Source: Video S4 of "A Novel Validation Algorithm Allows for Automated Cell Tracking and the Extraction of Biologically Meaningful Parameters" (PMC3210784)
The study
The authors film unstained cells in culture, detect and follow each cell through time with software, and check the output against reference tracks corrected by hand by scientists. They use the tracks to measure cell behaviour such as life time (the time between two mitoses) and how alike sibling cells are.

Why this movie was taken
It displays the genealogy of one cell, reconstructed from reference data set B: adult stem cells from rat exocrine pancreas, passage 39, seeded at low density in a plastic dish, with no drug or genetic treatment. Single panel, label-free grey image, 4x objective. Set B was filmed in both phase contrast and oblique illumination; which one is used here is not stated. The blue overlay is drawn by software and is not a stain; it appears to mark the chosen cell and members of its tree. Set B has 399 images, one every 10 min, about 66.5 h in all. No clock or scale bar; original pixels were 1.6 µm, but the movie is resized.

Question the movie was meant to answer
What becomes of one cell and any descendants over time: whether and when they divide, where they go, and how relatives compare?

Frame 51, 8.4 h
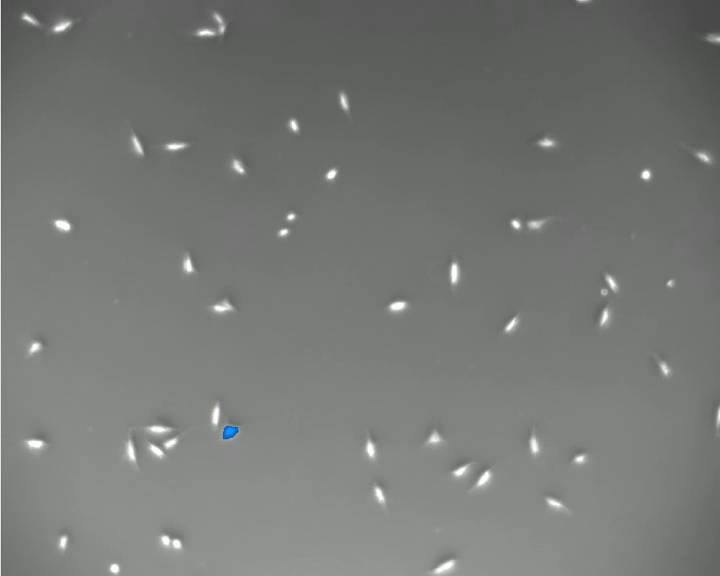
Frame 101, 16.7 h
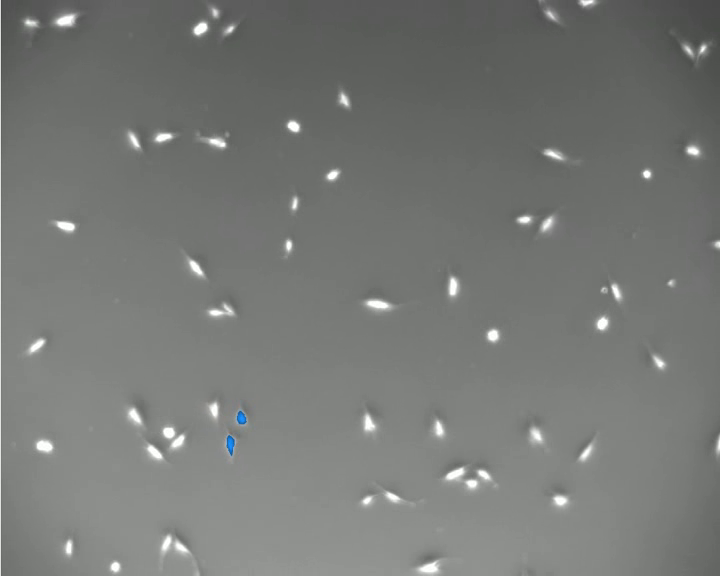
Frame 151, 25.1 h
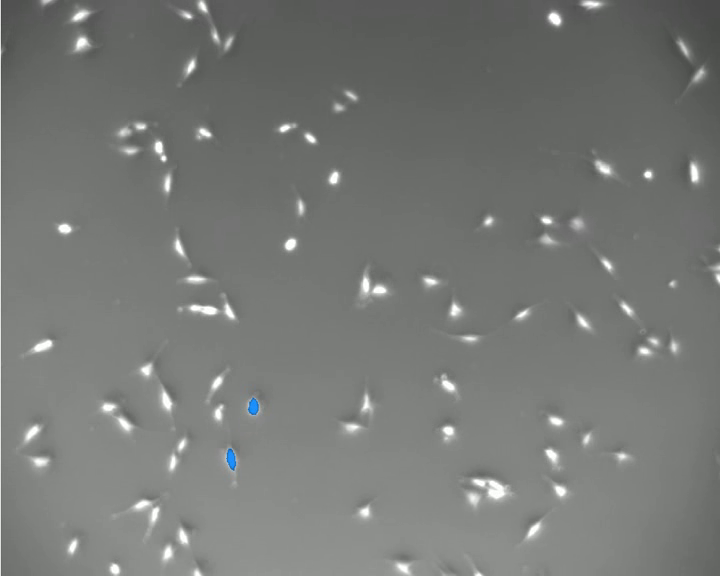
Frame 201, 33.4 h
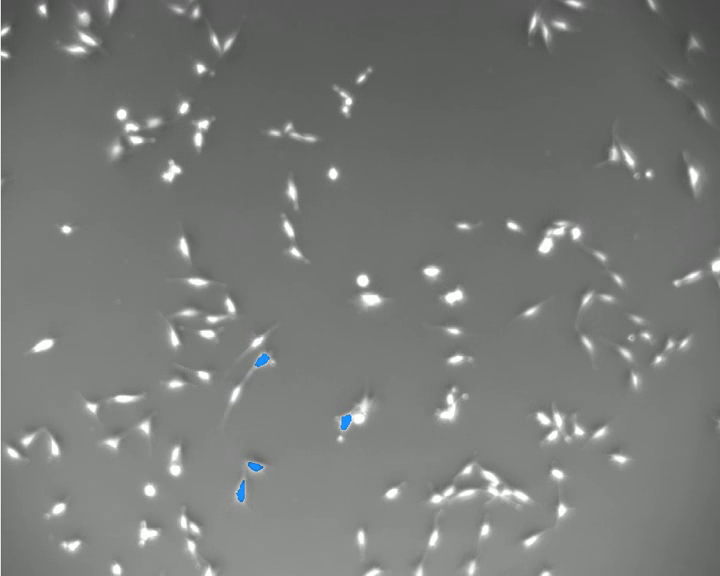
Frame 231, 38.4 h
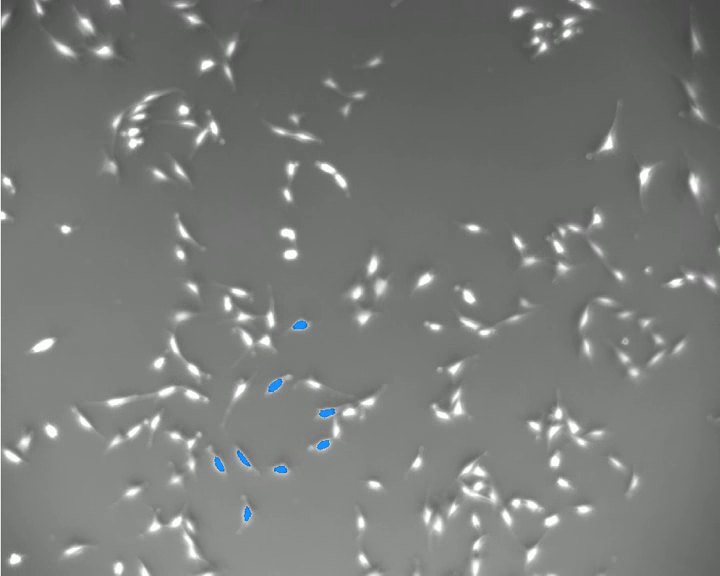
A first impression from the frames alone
The family of a failed-cytokinesis cell proliferates for at least two more generations, in step and apparently two-way. Seen: one round cell became two-lobed at about 5.0-5.7 h, was one body by 6.0 h, stayed single, rounded by 20.6 h and gave two cells at about 22.6 h. At its site the contact sheets then show two large cells, both dividing around 33.4-36 h to give four. Four compact or round bodies appear together at 45.4 h, and about eight elongated cells follow by 48.3 h. The intervals are roughly 11-12 h, longer than the marked line's 7.6-9.0 and 9.4-10.6 h over similar times. Established: tetraploid cells after cytokinesis failure often arrest through p53/Hippo signalling, or divide multipolarly because they carry extra centrosomes. Inference: if this cell was binucleate, the passage-39 culture tolerates genome doubling, clusters its centrosomes and passes on a larger, slower, synchronous state. This extends the notes, which stopped at the slow first mitosis. Nuclei are not visible, and the later tree is read from sampled frames.

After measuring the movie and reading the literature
A cell that failed to split founds family
One rat pancreas cell that began to split in two but merged back into one later divided two ways and gave 2, 4 and then 8 larger-than-usual cells, after which four of four granddaughters of one first daughter stopped dividing while four of four of the other divided again.

What cannot be tested here comes first: no movie shows nuclei, DNA or centrosomes, and no independent movie gave a usable test. Genome doubling and centrosome clustering stay inferences.

The cell does fail to divide. In phase and oblique images of one field it rounds, furrows into two lobes for about five frames, and becomes one flat cell for 14 hours with nothing else nearby. Its next mitosis is abnormal: about 11 frames from rounding to cleavage, with a many-cornered stage, before giving two cells. The paper's typical example takes about 45 minutes. The reader's sampled tree is right: two cells, four at 205-210, eight at 274-287, all seven divisions two-way.

The interpretation holds in part. Rounded mitotic area rises from 107 to 175 px and stays high: 6 of 8 clean family mitoses reach 171 px, against 1 of 51 unrelated central ones. Against this, 9.4 % of unrelated mitoses in the whole field are as large, the oblique images show a weaker excess, and mitoses everywhere enlarged after seeding. 'Slower' is true against the marked tree but not in general: an adjacent unrelated family takes 12-13 h and set B lifetimes span this range. Synchrony is ordinary; the paper reports symmetrical siblings.

Three aborted divisions turned up among 62 early rounding detections. Two re-entered and divided two ways; the second family's daughters then cycled in about 10 h. The third waited about 38 h before what is probably a giant mitosis. So two of three cells tolerate failure; this says little about the culture.

The reader missed the next generation. Four of four granddaughters of one first sister divide at 333-348; none of the other four does by the end, 19-20 h. Only 2 of 39 cleanly linked unrelated cells nearby, and 21 of 143 in the field, show no mitosis over this time. The four are close relatives, so this is one lineage, not four independent events. Unequal inheritance at the abnormal mitosis is possible; correlated sibling arrest or local position are untested alternatives.

The passages and figures of the source paper examined do not discuss this. Published work shows that cells failing cytokinesis can cycle and that new tetraploids often resolve into two daughters and continue. This is a well-documented spontaneous case of a known kind.

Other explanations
1) Two separate cells touched and parted: about 1 %. One cell before, a furrow through one rounded body, one cell for 14 h after.
2) Sisters finished dividing and re-fused rather than the furrow regressing: about 15 %. Not separable at 4x and 10 min; same doubled product.
3) A daughter hid or died: about 4 %. No second body or debris in phase at 38-123, and the next mitosis is large and single.
4) Large mitotic size is only recovery after seeding or field position: about 15 %. After removing the family, central mitoses are not large (1 of 51 at >=171 px), but whole-field 9.4 % are and part of the founder's jump is shared by the field.
5) The late split between subclades: ordinary correlated sibling arrest or stress about 45 %; unequal chromosome or centrosome inheritance at the abnormal first mitosis about 35 %; local position (the 1a cells lie together) about 20 %. Background non-division of 5 % nearby and 15 % in the field makes 4 of 4 unlikely for independent cells, but the four are siblings and cousins and count as one lineage.

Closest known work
Nearest, opened in passages: PMC7250578 (Baudoin et al. 2020): newly tetraploid DLD-1 and p53-null RPE-1 cells after drug-blocked cytokinesis, phase time-lapse through two divisions; about 20-30 % bipolar anaphases, multipolar anaphases often giving only two daughters, asymmetric centrosome clustering, daughters of bipolar divisions faring better. Same: re-entry, two-way outcome, further divisions. Left as new: a spontaneous, undrugged rat case followed over about four cycles, with two sister subclades that part ways (n = 1 lineage).
PMC554097 (Wong & Stearns 2005, opened in passages): failed cytokinesis does not itself arrest primary human fibroblasts. Differs: S-phase entry, no family tree.
Search abstracts only, not opened: PMC5355243 (bipolar mitoses of asbestos-induced binucleates), PMC13147676 (spontaneous genome doubling in mouse fibroblasts), PMC6565746 (tetraploid rodent cardiac cells escape senescence), PMC10413984 (review of extra centrosomes).

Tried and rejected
Slow cycle as a special trait: rejected (adjacent family 12-13 h, second failed family about 10 h, Fig 13C), although the family is slower than the marked tree. Synchrony as special: rejected. Persistently round cell at (67,232) as another failed mitosis: rejected, no furrow seen. Field position as the cause of large mitoses: not supported once the family is removed (a check against). Automated search for failed cleavage in S5: too few mitoses detected to be a negative. Tripolar division at 208-211: rejected, the third body is a cousin. Brightness peak of cell d at 346: its dividing neighbour, label briefly lost.

